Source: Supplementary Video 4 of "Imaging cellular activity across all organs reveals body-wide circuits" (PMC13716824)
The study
The authors image calcium activity in cells across the body of living larval zebrafish with spinning-disk confocal microscopy. To follow individual cells over time, they record a second colour as an anatomical reference, estimate local tissue motion from it, and use that estimate to correct the recording computationally (registration).

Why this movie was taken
To compare the reference channel before and after registration. The fish is a Danio rerio larva, 7 days post-fertilization, from the line Tg(β-actin2:mCherry-CAAX), which carries a red membrane marker in cells throughout the body. The channel is shown in greyscale and is meant to report anatomy, not calcium. Sagittal view, 20x 0.75 NA air objective; fish are embedded in agarose for imaging. Left panel: pre-registration. Right panel: post-registration of the same data. Printed labels mark muscle, kidney, gall bladder and gut. Scale bar 50 µm. No clock is printed; the frame interval and total duration of this movie are not stated.

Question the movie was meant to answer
How do the tissues move or shift over the recording, where, and how do the two panels compare?

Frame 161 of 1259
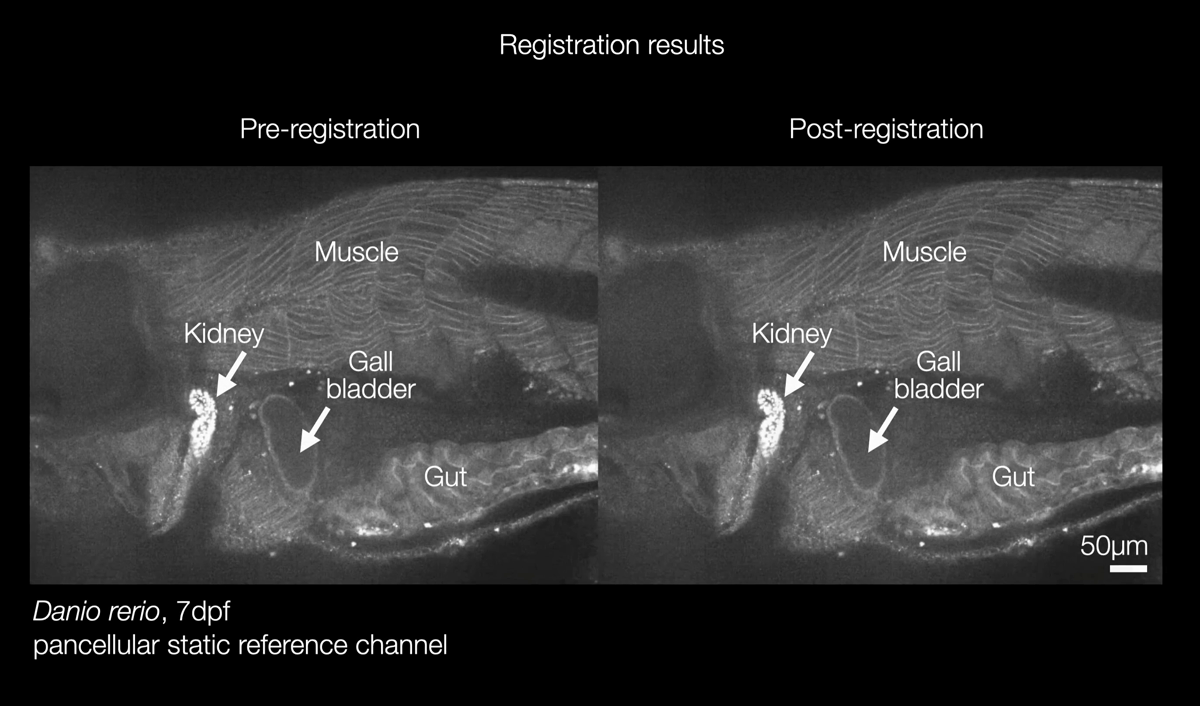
This larva's trunk packs together organs that move by different means, and the experiment asks how far they shift and whether registration can hold their cells in place. mCherry-CAAX is a lipid-anchored protein that marks cell membranes, so it reports where cells are rather than their calcium activity. The myotomes appear as stacks of long fibres outlined by their membranes and divided by myosepta; in zebrafish, motor neurons make these fibres shorten quickly. Below them, the gut epithelium is thrown into folds around a narrow lumen. By 7 dpf, smooth muscle, enteric neurons and pacemaker cells generally drive slower gut waves, which could tug on neighbouring organs.

The gall bladder is a thin epithelial wall around a dark, membrane-free lumen, and its smooth, elongated outline suggests it holds bile. The kidney tubule is by far the brightest tissue, probably because its cells have densely folded membranes or accumulate the reporter by endocytosis, though stronger promoter activity is also possible.

At this moment the organs look intact, and the two panels match closely in organ position and shape. One frame cannot show whether the gut is contracting or at rest, so this serves as the baseline for judging later displacement.

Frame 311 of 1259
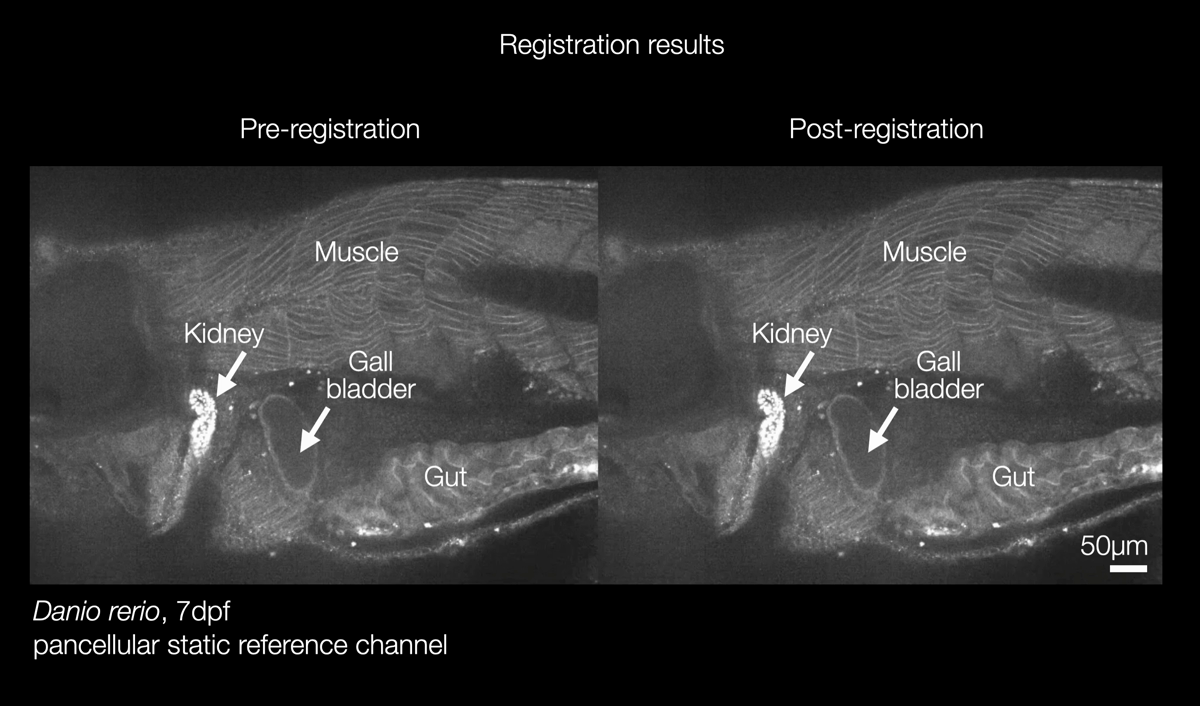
The larva's physiology cannot be followed over this stretch, because the recording is held on a single still image: the organs, the bright spots and even the grain repeat unchanged in both panels, and motion begins only at about frame 310. The steady outlines therefore do not show that the gut is between waves, that the myotomes are relaxed or that the gall bladder is keeping its bile.

What the still provides is the starting anatomy. The dorsal and ventral gut epithelia lie pressed together in folds with almost no open lumen, so any later opening of the gut should be easy to recognise. The lower gall bladder is about 50 µm across, which sets a reference for filling or emptying. A few bright, rounded bodies sit at the ventral body wall and below the posterior muscle; whether they are fixed or mobile is unknown.

The close match between panels is expected for one shared starting image. Whether registration preserves quiet tissue, or corrects moving tissue, remains untested.

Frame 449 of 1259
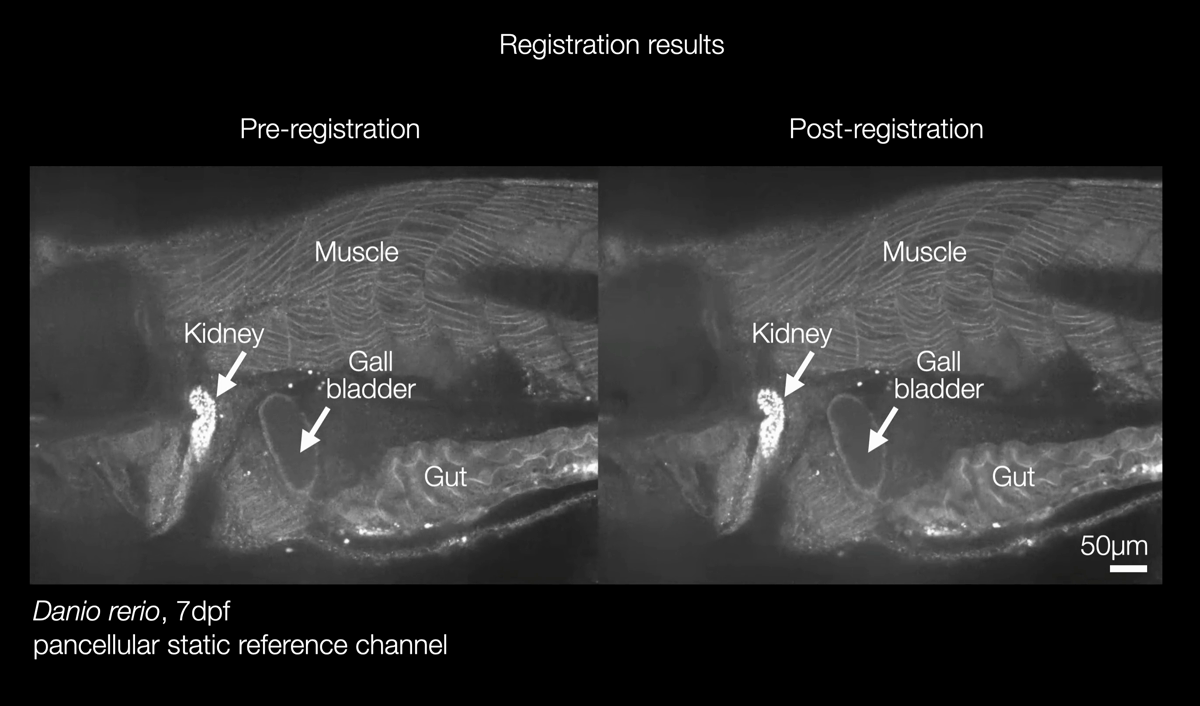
The larva's organs stay nearly still as the recording starts to run, while individual bright bodies move between them. Before registration, the myotomes and kidney tubule stay within a micrometre of where they began, and the gall bladder and gut wall within about two. The gut shows no constriction and its lumen stays closed, so smooth muscle is either quiet or too weak to deform the wall here. The gall bladder keeps its width, giving no sign of bile release.

The clearest mover is a bright body at the ventral body wall, below the gall bladder, which travels about 23 µm toward the tail. A second body, in the space beneath the gut, meanwhile moves roughly 10 µm toward the head. Opposite movements beside still organs point to independent cells, perhaps leukocytes, rather than tissue drift; mCherry-CAAX cannot identify them, and material carried by body fluid remains possible.

After registration, the travelling body is not shown moving: a fading mark stays at its starting place. The corrected panel therefore holds the anatomy steady but does not faithfully keep this cell-sized movement.

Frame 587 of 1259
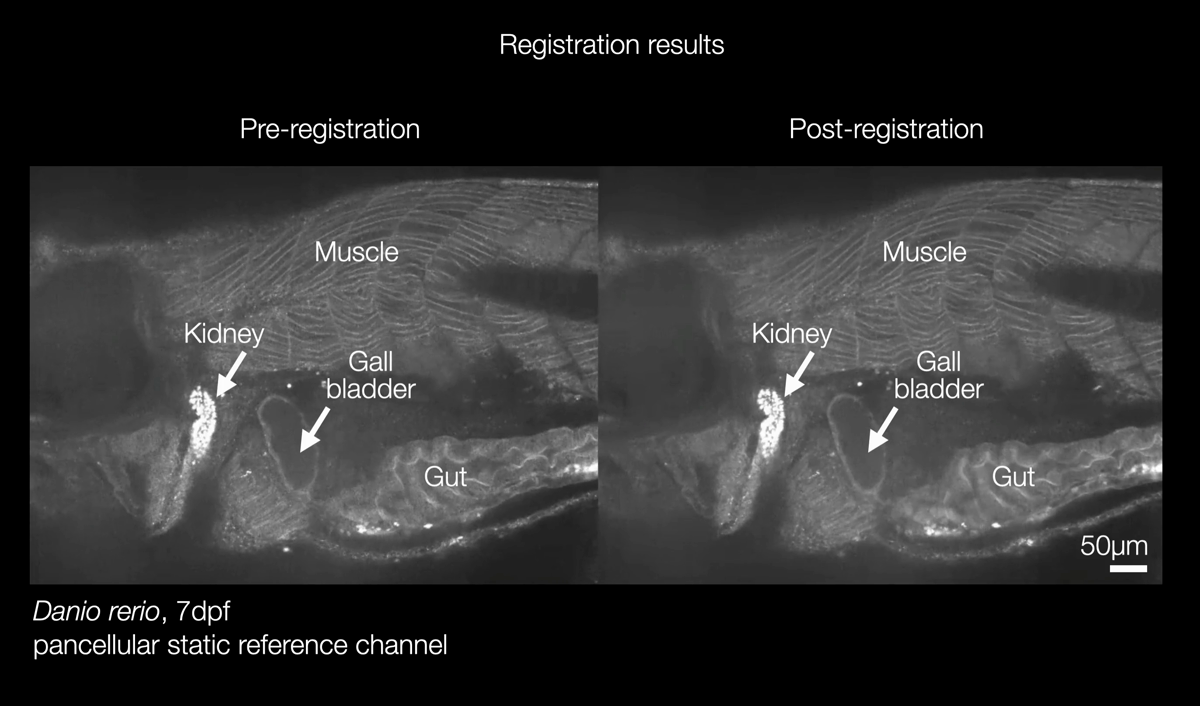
The larva's body wall flicks once, and its gut then begins to deform. At about frame 535, before registration, the myotomes jump roughly 4 µm toward the head for a single step of the recording and spring back. That abruptness fits a brief skeletal-muscle twitch or body flick better than slow drift. The kidney tubule hardly follows.

Late in the interval, the gut wall changes shape in small, abrupt steps. Its dorsal side has risen by about 3 µm, and a thin dark lumen starts to appear between epithelia that had been pressed together. Smooth-muscle contraction is the likeliest cause because neighbouring organs do not jump with it, but no travelling wave can be resolved. The gall bladder's dorsal end eases a few micrometres toward the tail and then back, with no change in width.

Bright spots below the posterior muscle become fewer. The body at the ventral wall reverses, moving about 13 µm toward the head and then partly back, which supports independent movement.

Registration cancels most of the muscle flick and keeps the gut in its starting shape.

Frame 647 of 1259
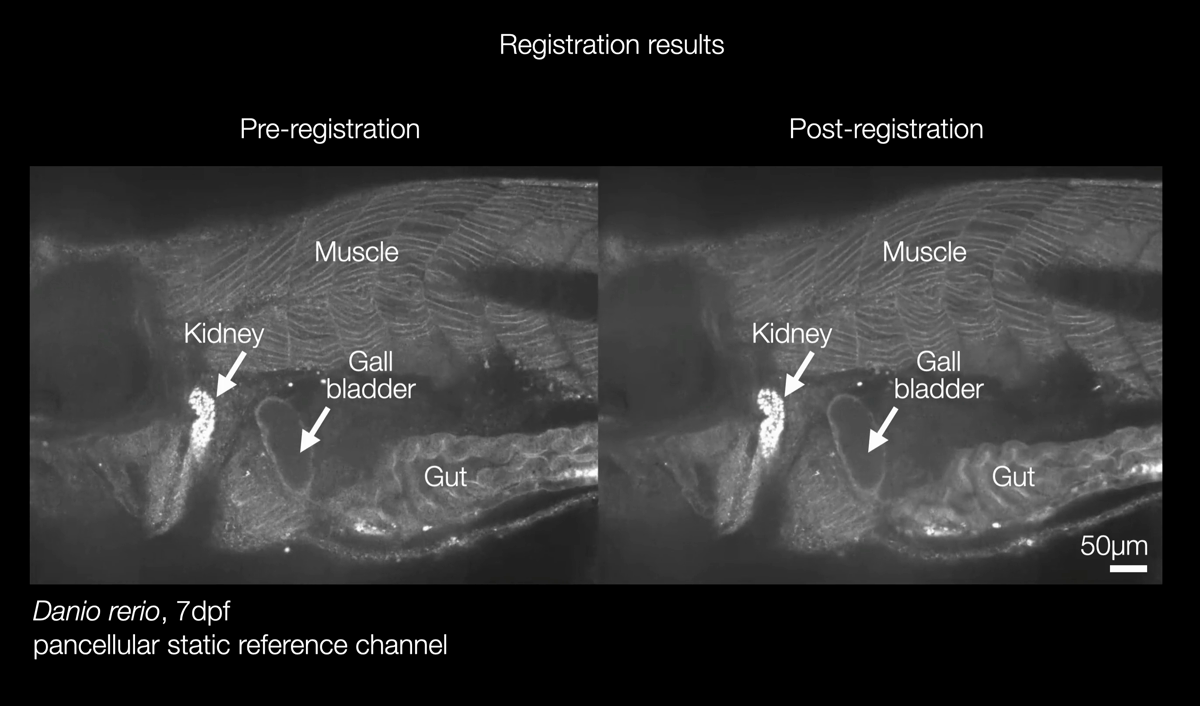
The larva's gut now contracts in abrupt episodes and starts to open between them. At about frames 595 and 619, before registration, the wall changes shape for a single step of the recording; in the second episode the anterior dorsal wall caves in and then recovers. Muscle, kidney tubule and gall bladder make no comparable jump, so smooth-muscle contraction is likelier than a shift of the whole fish. In other zebrafish larvae, periodic intestinal contractions travel along the gut [PMC11708011]; here each episode is too brief to show a direction.

As these episodes pass, the dorsal epithelium lifts away from the ventral one and a dark lumen appears, while the bright material in the posterior lumen becomes more extensive. Fluid or content moved by the contractions could be separating the walls. The gall bladder's dorsal end moves about 3 µm toward the head without narrowing clearly, probably pushed by the gut.

Bright spots reappear below the posterior muscle, several in new places, as expected if cells move into the section.

The registered panel shows neither the open lumen nor the returning spots, so it pulls real gut deformation back toward the starting anatomy.

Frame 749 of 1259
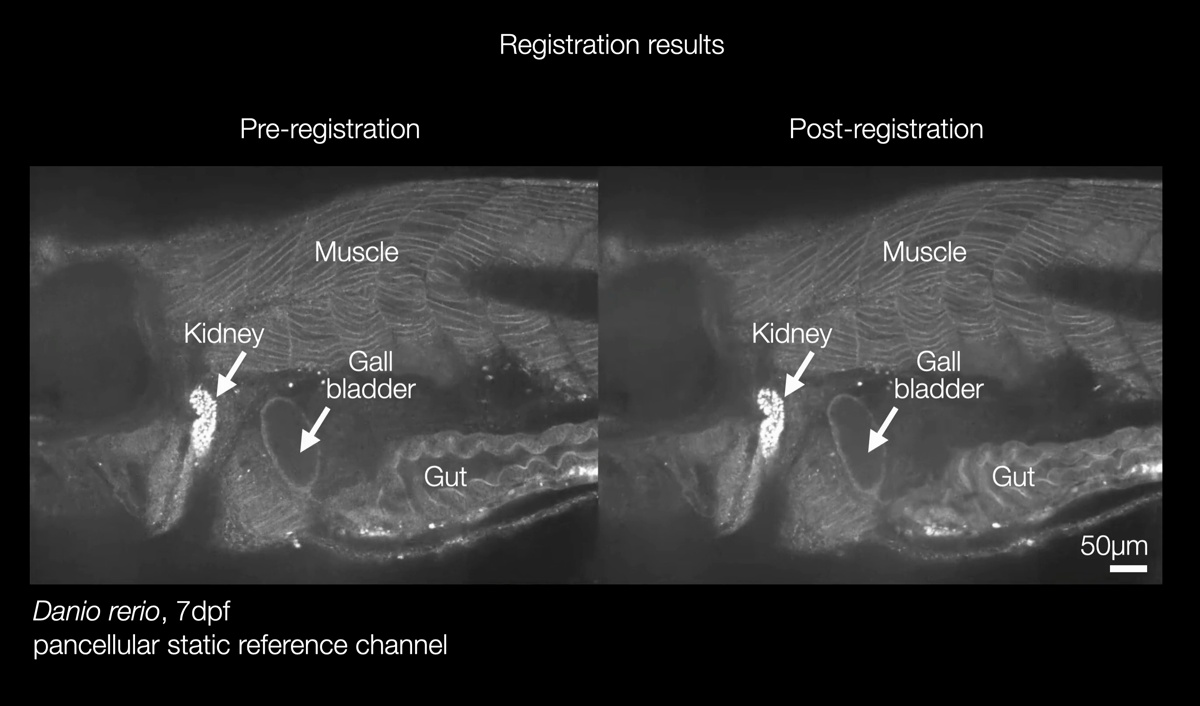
The larva's gut gives another abrupt contraction, at about frame 667, and then fills out. Its lumen is briefly pinched, recovers at the next step, and then widens until about 1,200 µm² of open lumen is visible, flanked by scalloped dorsal and ventral epithelia. The scallops are thus the folded lining seen as the two walls separate. Relaxing smooth muscle with incoming fluid or gas would produce this; a local change of depth could contribute.

As the lumen opens, the gall bladder's dorsal end moves about 7 µm toward the tail, undoing its earlier headward shift, while its ventral end moves only about 3 µm. Its width stays near 50 µm, so neighbouring gut probably carries and tilts it rather than making it empty. The myotomes creep about 2 µm tailward; the kidney tubule shifts by only about a micrometre. The bright body at the ventral wall advances about 13 µm the same way, farther than the body wall, and then stops.

Registration holds the gall bladder and myotomes within about half a micrometre, but also keeps the gut lumen shut. It removes a real change of gut shape along with the displacement.

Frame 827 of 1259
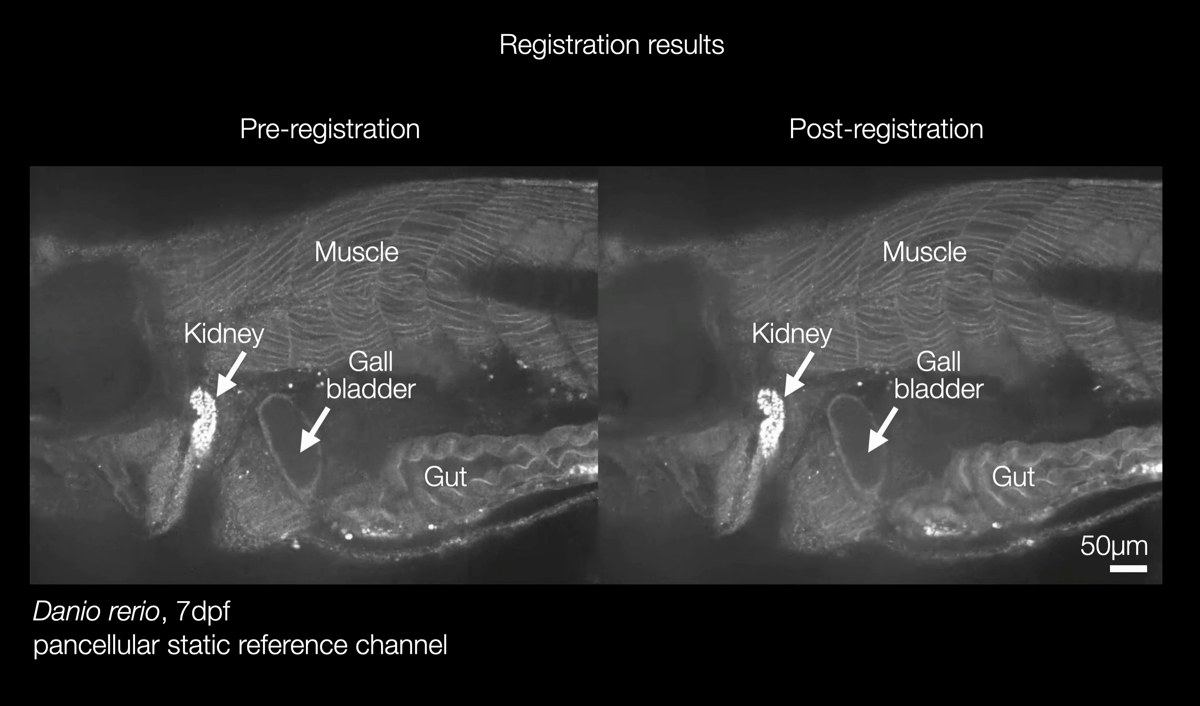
The larva's gut gradually closes again, with its visible lumen falling to about half, while the body wall keeps creeping. No abrupt contraction interrupts this, so slow return of smooth-muscle tone or loss of contents is likelier than a peristaltic wave.

The gall bladder tilts: before registration, its dorsal end moves about 3 µm toward the head while its ventral end moves about 3 µm toward the tail. An organ swinging about its middle is probably being turned by its neighbours; its unchanged width gives no sign of bile release. The myotomes shift a little farther tailward, by up to about a micrometre, and the kidney tubule by about half that.

A new bright body appears in the space beneath the anterior gut and within a short stretch travels about 20 µm to the gut's ventral surface, where it stays. The bright body at the ventral body wall does not move with it. A leukocyte crossing the body cavity would do this, although a body carried in fluid could too.

After registration, the gall bladder stays fixed, the gut keeps its closed starting shape and this crossing body is not seen.

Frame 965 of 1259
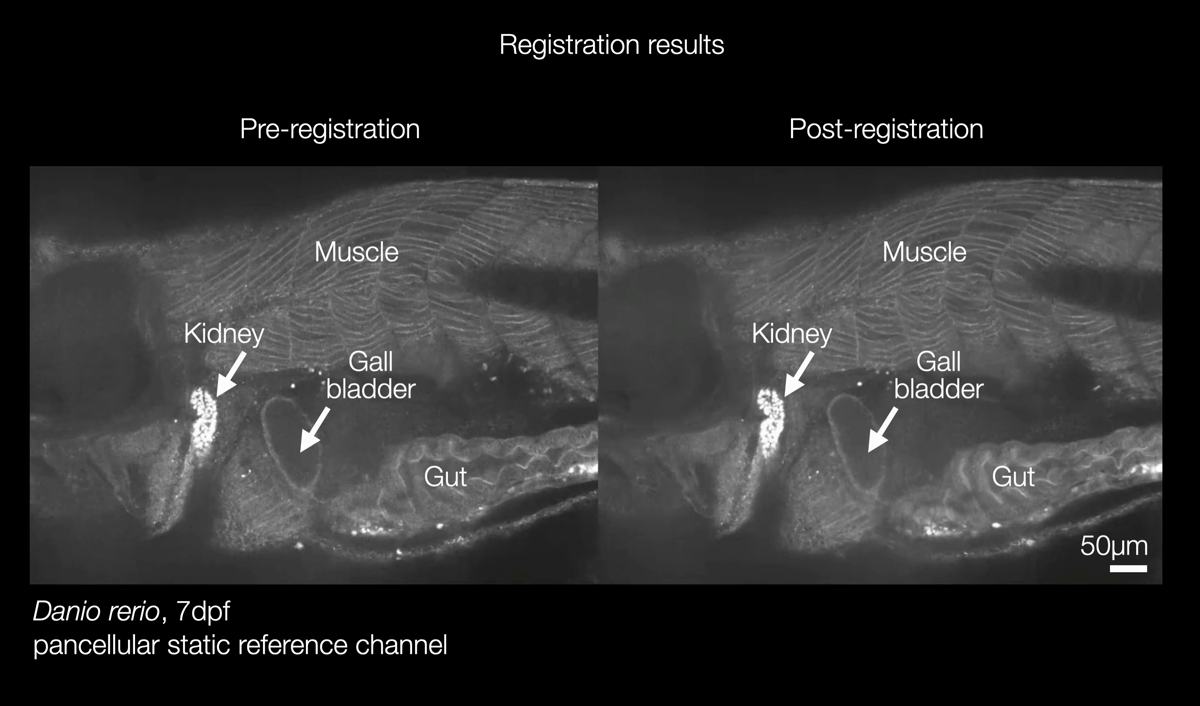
The larva's gut goes on closing after one isolated abrupt contraction at about frame 835, which distorts the posterior wall for a single step. Its open lumen shrinks to less than half over the interval, and the gap beneath the anterior gut widens again. A single contraction followed by continued narrowing fits rising smooth-muscle tone better than a train of peristaltic waves.

The myotomes creep another one to two micrometres toward the tail before registration. Their fibres keep essentially the same pattern once that displacement is allowed for, so most of their changed appearance is sliding within the plane rather than shortening or a new depth. Slow settling of the body in agarose could do this.

The gall bladder's dorsal end moves about 4 µm tailward, mostly late, while its ventral end hardly moves, so the earlier tilt relaxes without emptying.

The bright body at the ventral wall briefly stretches into two lobes and then rounds up, as a cell changing shape might, though two overlapping bodies would look similar. Spots below the posterior muscle rearrange individually.

Registration fixes muscle and gall bladder, but most moving spots are missing rather than carried along.

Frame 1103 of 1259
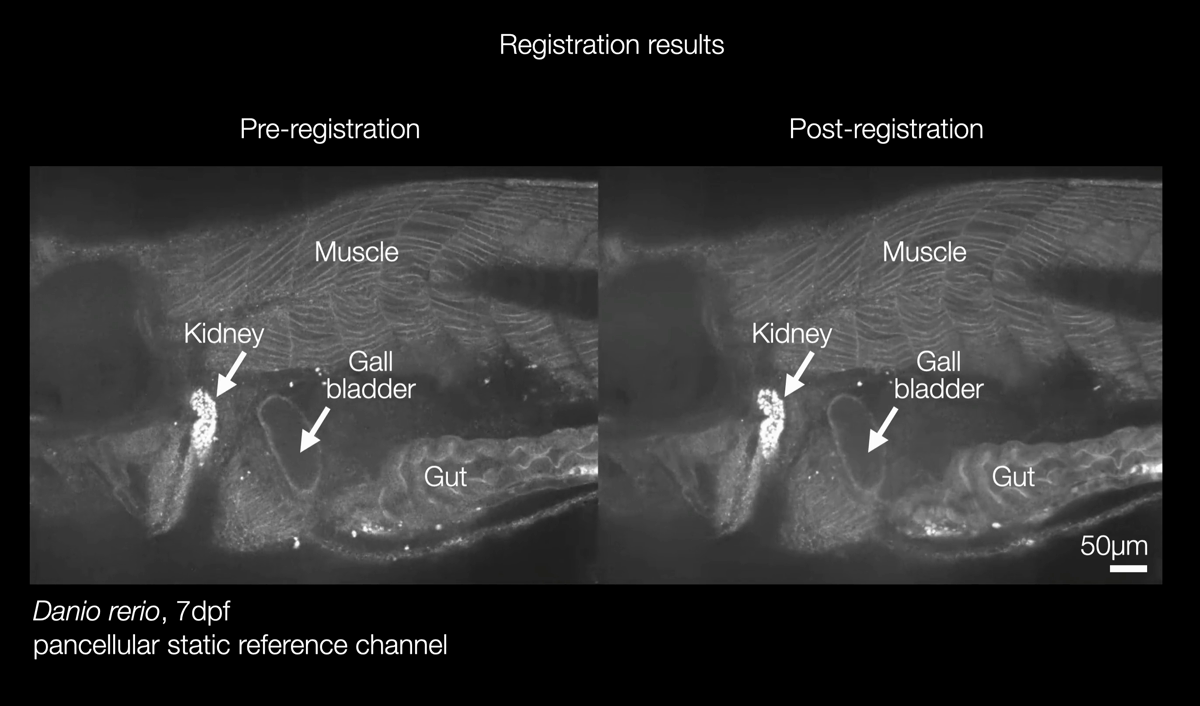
The larva's gut lumen nearly closes, bringing the epithelia back together much as at the start. No large contraction is seen over most of the interval, with only slight jerking near its end, so this looks like slow tone or loss of contents.

The gall bladder repeats its earlier tilt. Before registration, its dorsal end stays put for about the first half and then swings about 5 µm toward the head, while its ventral end has moved a few micrometres toward the tail. Its width is kept, so it is probably turned by surrounding tissue rather than emptying. The myotomes do not hold position: they slide another two to three micrometres tailward, with one brief flick near frame 1003, while the kidney tubule barely moves. The body wall therefore drifts differently from the organs beneath it.

One bright spot below the posterior muscle travels nearly 30 µm toward the head, against the muscle's drift. That strengthens the case for mobile cells, perhaps leukocytes.

Registration cancels the tilt and the muscle drift. The gut keeps its starting folds there and the travelling spot is not shown, so neither change survives correction.

